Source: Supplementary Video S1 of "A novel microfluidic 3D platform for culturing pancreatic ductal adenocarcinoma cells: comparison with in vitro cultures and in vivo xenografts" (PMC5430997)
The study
The authors load human pancreatic cancer cell lines into a perfused polymer chip (HepaChip) and compare them with flat cultures, spheroids and mouse xenografts.

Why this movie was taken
It records the cell-loading step. PANC1 cells, suspended in a low-conductivity sucrose medium, are pumped through a culture chamber at 100 µL/min while electrodes on the chamber side walls apply a high-frequency field (350 kHz, 145 V peak to peak), which exerts dielectrophoretic forces on cells. Each chamber has three collagen-coated ridges, each with a culture region of 1 mm × 60 µm; the paper also mentions ramps, channels and pillars. Single greyscale microscope view, apparently transmitted light; no fluorescent marker is mentioned. Nothing is labelled in the frames, and there is no clock or scale bar. Frame interval is not stated; loading typically lasted 3 to 5 min. When the field is switched on relative to the first frame is not stated.

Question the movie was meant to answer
How do the cells move and where are they found in the chamber during loading with flow and the electric field?

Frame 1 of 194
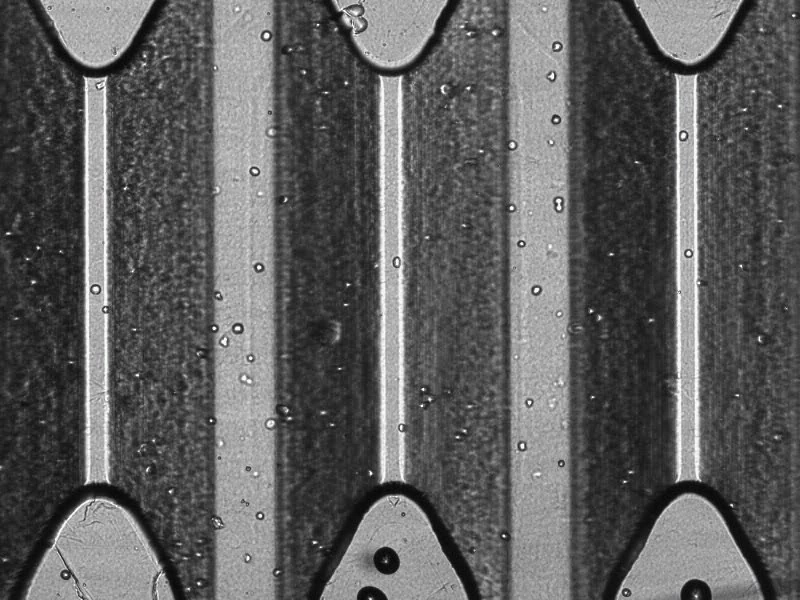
The PANC1 cells, an adherent human pancreatic cancer line, are suspended singly and have not yet gathered at their culture sites. The three narrow strips, each running between two rounded pillars, match the proportions of the 1 mm × 60 µm collagen-coated ridges. The dark flanks are probably the ramps, and the two broad bands between them the deeper channels.

Sucrose keeps the cells in osmotic balance while carrying little current. An intact cell has a salty, conductive cytoplasm inside an insulating membrane. At several hundred kilohertz, the field is expected to couple through that membrane and polarise the cytoplasm more strongly than the medium, drawing the cell toward the strongest field, presumably at the ridges. Cells with leaky membranes lose ions and should respond less. The movie tests whether this pull can capture cells against the drag of flow, before collagen adhesion can take over.

For now, cells lie scattered in the channels and over the ramps, some out of focus and so at other heights, with only about two on or beside each ridge. They are round and mostly single, with an occasional touching pair that may be a doublet or a dividing cell. None has visibly spread. One frame cannot show whether the field is on.

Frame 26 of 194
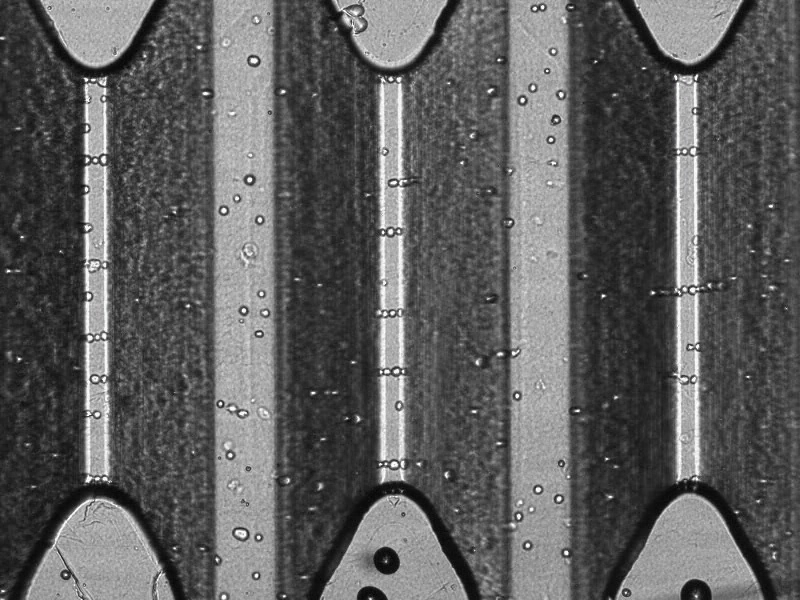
The PANC1 cells have begun to be captured on the ridges, probably because the field was switched on between frames 18 and 19. Until then the ridges stayed nearly empty, and the few cells on the middle ridge crept downstream along its edges by about a third of a cell diameter per frame, under a twentieth of the channel cells' speed, probably carried by slow flow near the surface. By frame 19 these cells had moved inward from the edges, one already paired crosswise, and within about four frames cells appeared along all three ridges.

Many cells line up in short rows across the ridge, one of which extends well over the ramps. Polarised cells act as dipoles that attract end to end along the field, which here should run crosswise between the side-wall electrodes. Settling or collagen binding alone would not order them this way. Gathering on the ridges and at the pillar tips suggests attraction to the strongest field.

Cells in the channels remain scattered, probably beyond the strongest pull or moving too fast. Captured cells are still round, so the field rather than spreading probably holds them.

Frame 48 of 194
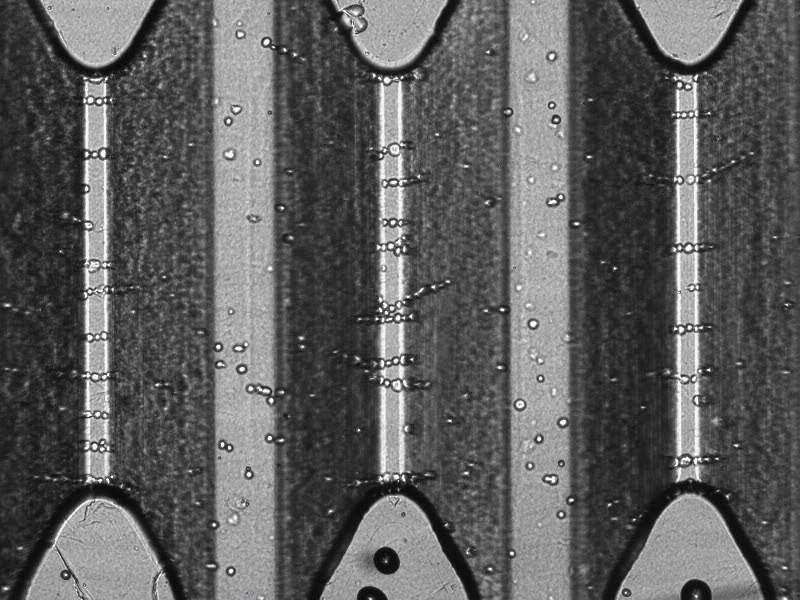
Capture continues, but the PANC1 cells are now held by a pull strong enough to keep them on the ridges without always stopping them from sliding along. More rows cross every ridge, and many extend onto the ramps. Some grow by docking: on the middle ridge, a short chain already formed over the ramp moved in and joined a ridge row. The polarised cells therefore attract one another before reaching the ridge, and each captured row probably offers a strong local field at its ends. A few chains now form even at the channel edges.

The longest row on the right ridge slid steadily toward the downstream pillar, another row there crept about a third as far and several on the left ridge stayed put. Outer arms bend the way the channel cells travel, so drag is probably greatest on cells reaching into faster fluid. But the cells nearest the upstream pillars of the middle and right ridges crept against the flow, so drag alone cannot explain sliding; a stronger field near the pillar probably draws them. Sliding rows are crowding together on the middle ridge. Such slip, in still-round cells, argues against firm collagen adhesion in the moving rows.

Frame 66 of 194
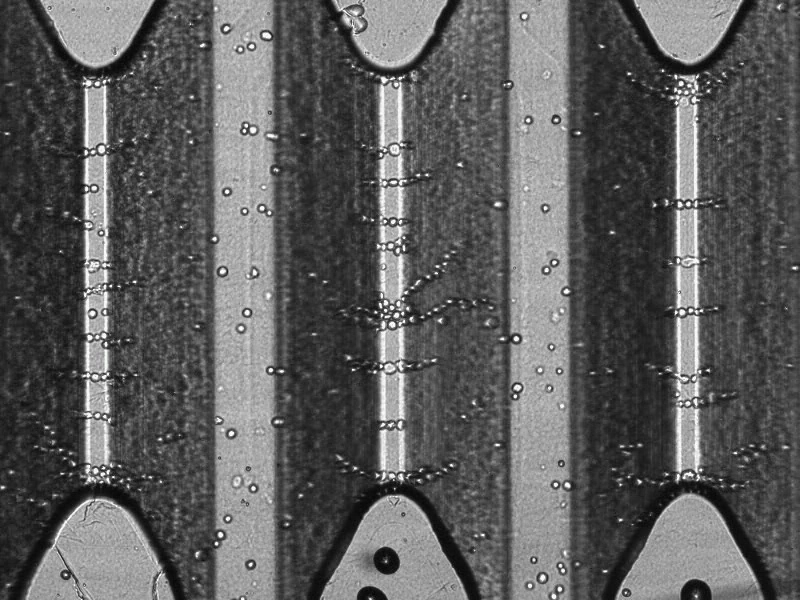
The captured PANC1 cells are now consolidating into packed clusters as well as recruiting more cells. On the right ridge, the long sliding row reached the downstream pillar and merged with the rows there, while the rows behind it followed more slowly. On the middle ridge, another row slid into the stalled group to form a compact cluster, whose outer arm then lengthened abruptly almost to the channel edge, probably because a passing chain docked.

Arms at both ends of the ridges sweep the same way, as expected from drag. But the right ridge's upstream-creeping row has now merged at its upstream pillar, and a left-ridge row did the same over several cell diameters. With all three ridges now showing this counter-flow movement, a stronger field near the pillar is a more likely cause than a local accident. Parallel dipoles side by side should repel, so merging rows probably pack in a staggered arrangement.

Other rows barely moved, perhaps through local collagen contact or a balance of forces. Cells remain round, with no visible spreading.

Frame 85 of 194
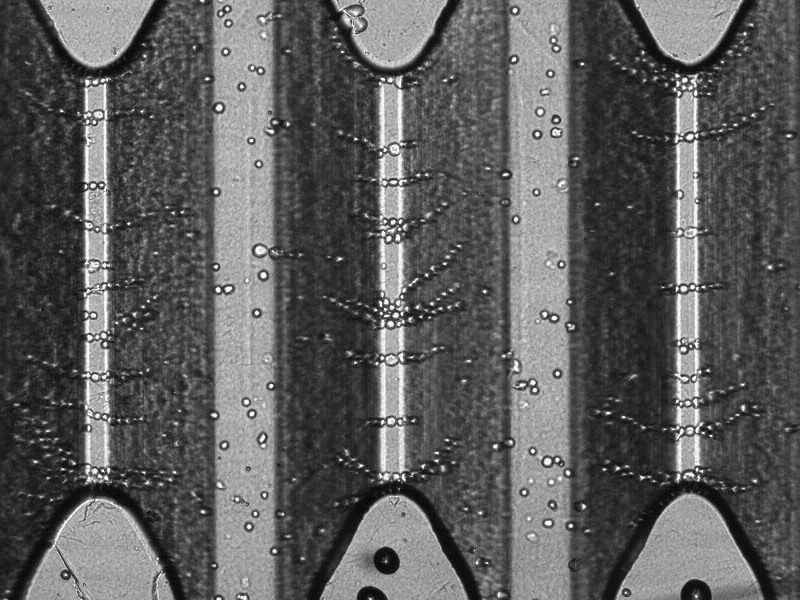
The PANC1 cells are still being recruited, but the longer chains now capture cells at the cost of extra drag. On the left ridge, a row that had barely moved gained longer arms and then slid faster toward the downstream pillar, which weakens collagen adhesion as the explanation for its earlier stall. On the right ridge, the leading row advanced steadily and grew a long arm, while two rows behind it moved less than half as far.

The links between cells are reversible. The longest arm of the middle cluster lost its outer cells within about three frames, just as the next row downstream gained an arm; that row probably caught the shed chain, then slid into its neighbour to form a second cluster. Field-induced attraction, rather than cell–cell junctions, would allow such rapid exchange.

Chains also pile up over the ramps beside the upstream pillars, especially at the left ridge, while channels keep supplying fresh cells. Captured cells remain round.

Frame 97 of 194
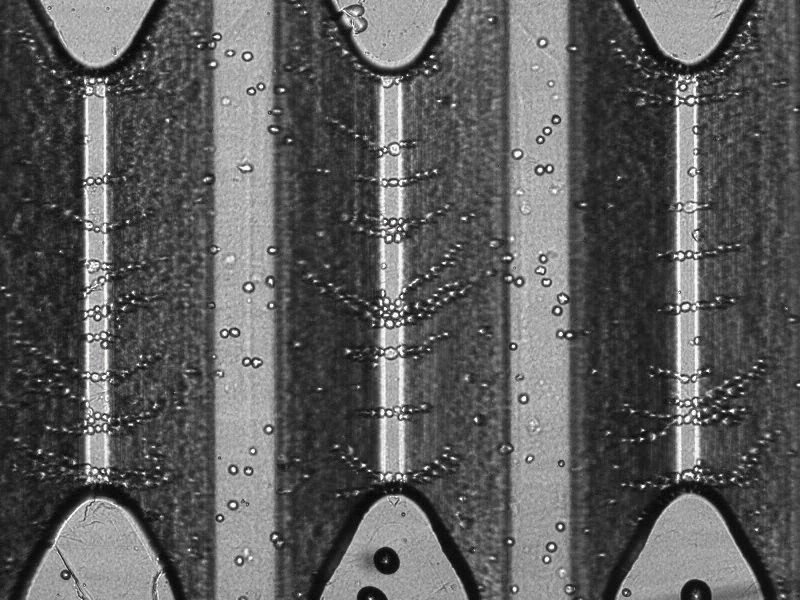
The PANC1 cells are sorting into mobile rows and stalled clusters, and the difference seems to depend on how many cells grip the ridge as well as on drag. On the right ridge, a small group of cells gained arms within about two frames, then slid steadily downstream, while the short-armed row just upstream stayed put. The leading row slowed near the downstream pillar after its arms had shortened, fitting both reduced drag and nearby cells or fields checking its advance.

Drag alone does not predict slip, however. The middle ridge's large cluster hardly moved even as one arm lengthened, so its many packed cells probably share the load. A similar cluster formed on the right ridge when a long-armed row closed on a stationary one.

On the left ridge, the sliding row merged at the downstream pillar, and extra cells joined a row near the upstream pillar, perhaps from the chains piled there. Single cells also creep, so most holding still appears field-driven; captured cells remain round.

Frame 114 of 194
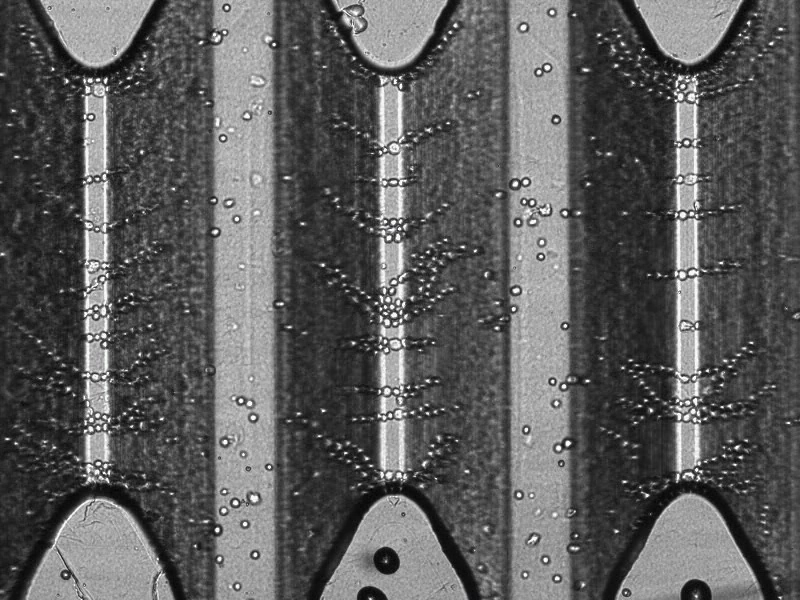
The PANC1 cells are increasingly captured through other cells already held, so existing chains do much of the collecting. The middle ridge's stalled cluster packed further, and late in the interval its upper arms thickened and one reached farther toward the channel, probably as passing chains docked. Short crosswise chains form at the channel edges, so some cells join before reaching the ramps. Chains now crowd beside the right ridge's downstream pillar as well as the upstream pillars.

Slip remains local. On the right ridge, the mobile rows slid downstream together, including short-armed ones, while the row just downstream of the large cluster gained long arms yet stayed put. Arm length therefore predicts sliding poorly; local grip or neighbouring fields may matter more. One longer-armed row closed on those ahead, then slowed, leaving nearly even spacing. Repulsion between side-by-side dipoles could explain this. Left-ridge rows barely moved as several arms grew. Captured cells remain round, so spreading adhesion is still not evident.

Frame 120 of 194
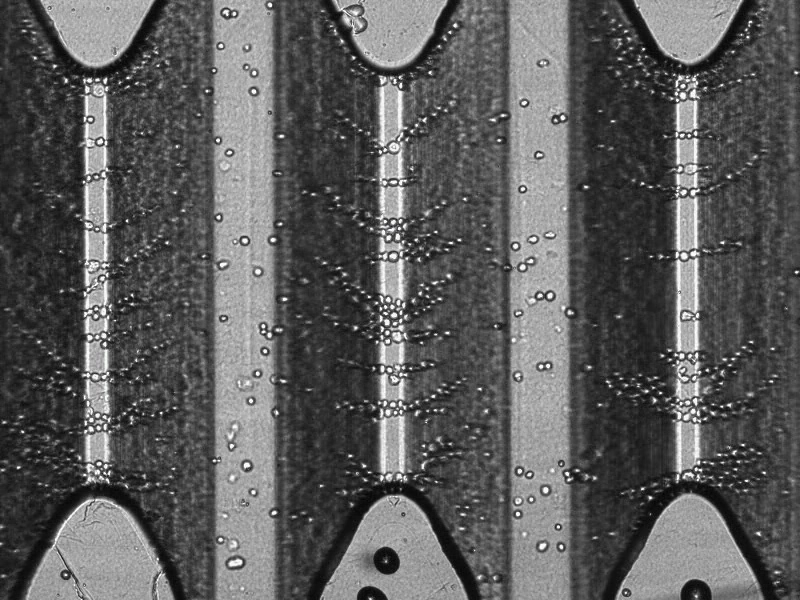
The PANC1 cells are now being handed in whole groups from one captured cluster to the next downstream. On the middle ridge, the thick arm of the large cluster came away within about three frames, together with a few cells at its root. Some formed a new row across the ridge, while the rest of the bundle came to lie against the next cluster. The packed core stayed put, so drag probably overcame the cell-to-cell attraction before it overcame the core's hold on the ridge. The upstream pillar's arm repeated this, shedding cells that joined the row ahead. Such rapid exchange fits reversible dipole attraction.

The core meanwhile gained a row that slid up behind it. On the right ridge, one long-armed row closed on its neighbour, so the even spacing noted earlier was temporary, weakening repulsion as its explanation.

Recruitment continues: a new row appeared in a gap on the left ridge, whose older rows barely moved. Captured cells remain round.

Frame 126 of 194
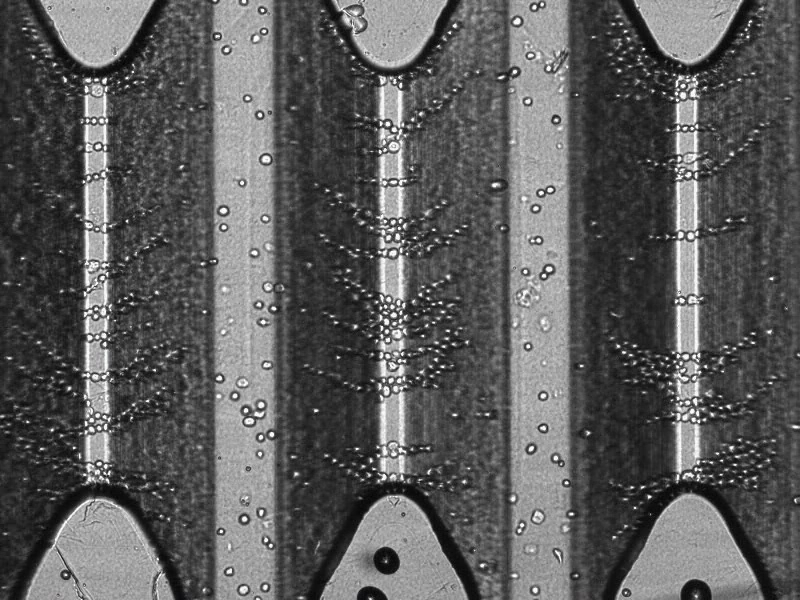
The PANC1 cells are again changing hosts in groups, now on the right ridge. The thick arm bundle of the upstream cluster swung downstream and, within about four frames, rested mainly on the rows ahead, while the core it left held its place. Drag thus redistributes chains more readily than packed ridge cells. Near the middle ridge's downstream pillar, a long-armed chain detached within about one frame and reformed just ahead, leaving a large round cell behind, so the weakest link was between cells.

Loose chains beside the middle ridge's upstream pillar docked as a new row, so these piles probably act as a reservoir. Two rows ahead slid toward the large cluster. On the left ridge, a lone cell became a three-cell row, and arms lengthened while their rows stayed put.

Grainy clumps, possibly dying cells or debris, appear in a channel without obvious capture; leaky membranes could explain this. Captured cells remain round.

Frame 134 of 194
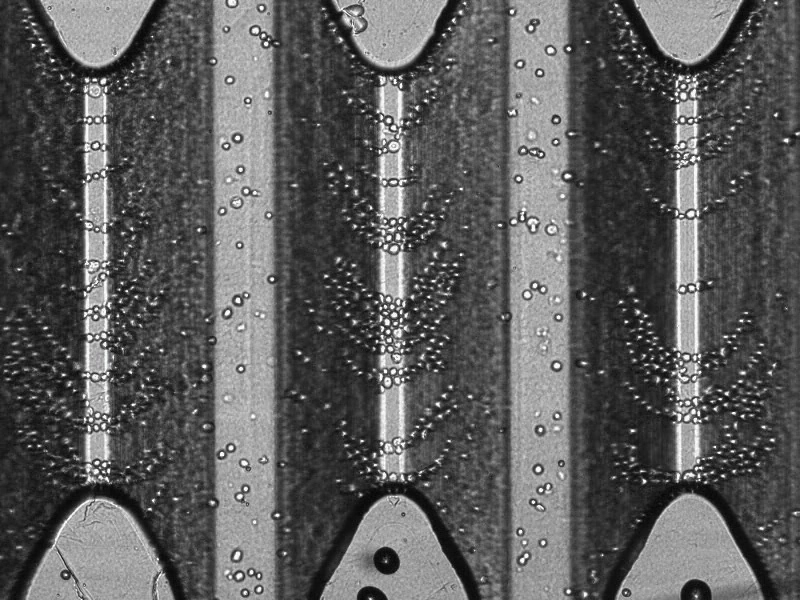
The PANC1 cells' chains are coming apart over the ramps on all three ridges at once, probably because the field was cut or sharply weakened. Until about frame 131, capture went on as before: the row just upstream of the middle ridge's large cluster joined it, the next row crept closer, and right-ridge rows slid downstream. By frame 133 the middle ridge's arms swept more steeply downstream. By frame 134 gaps had opened between neighbouring cells, and the left ridge's orderly arms had become loose clouds.

Without induced dipoles, round cells have little to bind them end to end, so flow can carry each one separately, and faster where it sits farther from the ridge. A surge in flow could also bend the arms, but cells in the channels did not speed up, which makes lost attraction the better explanation.

Cells on the ridges largely kept their rows and packed cores. Slow flow near the ridge, early collagen contact or a remaining field could explain this; one frame after release cannot separate them.

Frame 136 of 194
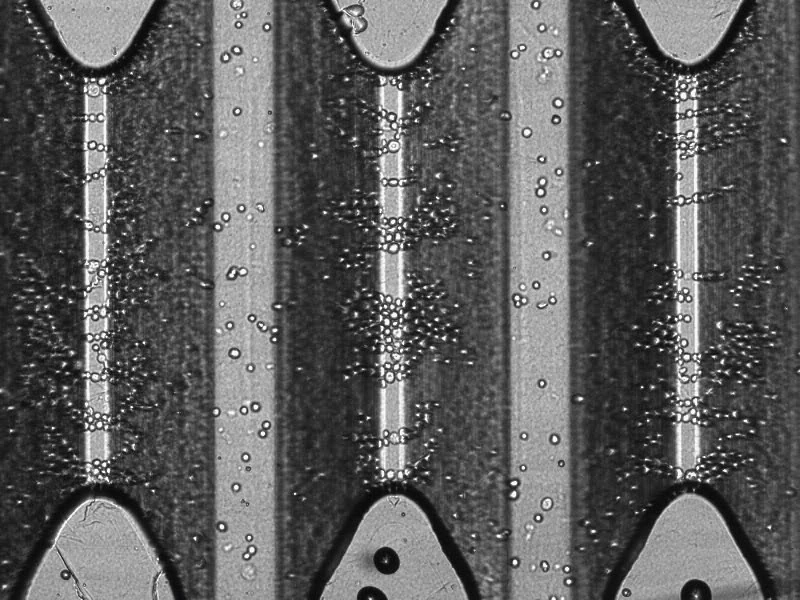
The PANC1 cells are being recaptured, so the field had probably failed or weakened only briefly and is pulling again. Through frame 135 the loosened cells drifted downstream over the ramps as open clouds, the outer ones about as fast as cells moved there before capture began, so little pull can have remained on them. By frame 136 many stand in short crosswise files, and some have reached the ridge: a stretch of the right ridge that was nearly bare now holds several cells. Cells in the channels travel at nearly the same speed as before, about 5% slower, which argues against either a surge or a pause in flow. Dipoles re-forming along the field would explain the straight files, before drag has had time to bow them.

Recapture is incomplete. Gaps separate many files, the left ridge's clouds stay loose, and the middle ridge's most upstream rows have lost much of their arms. Packed cores and most left-ridge rows held their places, whereas lone cells before capture would have crept about a cell diameter in the same time. Slow flow alone therefore does not easily explain the hold; packing, collagen contact or residual field could. The right ridge's short rows slipped onward, so the interruption does not show general adhesion.

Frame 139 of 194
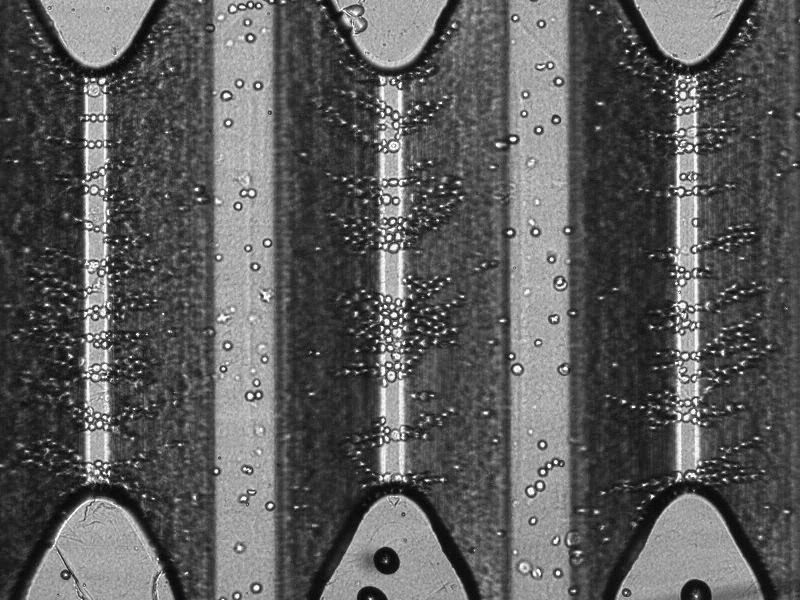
The PANC1 cells have rebuilt most of their captured chains, so the pull lost near frame 134 is probably largely restored. Gaps between files close progressively, and cells that drifted loose beside the left ridge are now lining up into arms, though some remain scattered. Induced dipoles would restore this order within a few frames, as cells again attract end to end.

New rows nucleate on the ridges too: on the left ridge one cell gained neighbours until a three-cell row spanned it, and a pair settled downstream of the middle ridge's smaller cluster. On the right ridge, a file reaching nearly from the channel edge linked to a row near the upstream pillar, then shortened and bowed downstream within a frame. The straight files of frame 136 are bowing generally, as expected once drag loads them.

Packed cores kept their places, while a right-ridge row slid downstream. A short oblique string in the channel suggests attraction extends there, but most channel cells still pass uncaptured.

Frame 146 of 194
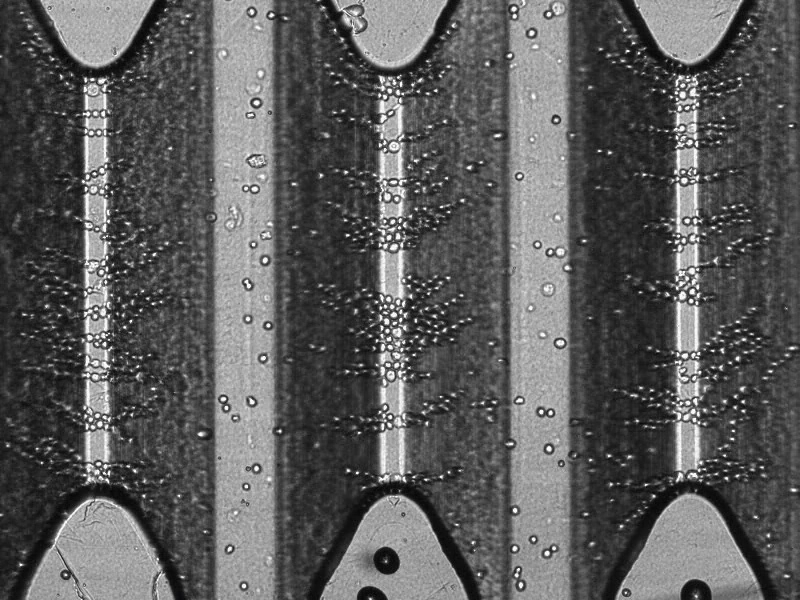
The PANC1 cells are back to sustained capture, with part of the retained population giving way along the ridges. On the right ridge, several rows and a cluster upstream of them slid downstream by about three cell diameters. One row joined a lone cell in its path and another closed on a stationary pair. The rows farther upstream stayed put despite carrying the thickest arms, so a gap opened between the two groups. Local grip or field therefore still seems to matter more than arm size.

Near the middle ridge's downstream pillar, a long-armed row slid past its neighbours and packed against the pillar, leaving the large round cell in place. That cell's row then gained arms, probably from chains shed upstream. The last free row before the upstream pillar also slid, gaining a longer arm.

Late on, a long string beside the right ridge's upstream pillar swung steeply downstream, perhaps peeling from that pillar's arms. Grainy clumps again passed along a channel uncaptured, consistent with leaky membranes. Captured cells remain round.

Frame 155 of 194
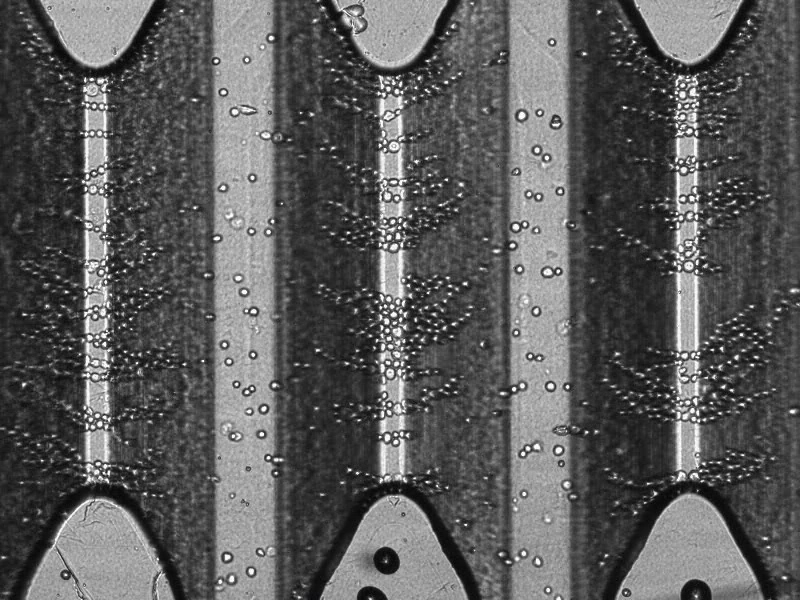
The PANC1 cells still trade chains downstream, and the right ridge again separates drag from grip. A cluster midway along it lost a long arm, which had joined the two rows ahead by frame 149. The lighter cluster nevertheless kept sliding, about three cell diameters in all, as did those rows. The upstream group stayed put while its arms thickened on both sides, partly because the steep string noted earlier swung in. Local grip or field, rather than arm load, therefore still best explains who slips.

In one channel, a crosswise file of about four cells travelled downstream intact for at least three frames with a grainy clump at one end. Dipole attraction thus holds chains together in fast flow before the ridge can capture them. The clump's attachment weakens the earlier suggestion that such clumps are unresponsive because of leaky membranes; some may contain intact cells.

On the middle ridge, a new short row appeared near the upstream pillar, probably fed by its arm. Left-ridge rows mostly held; captured cells remain round.

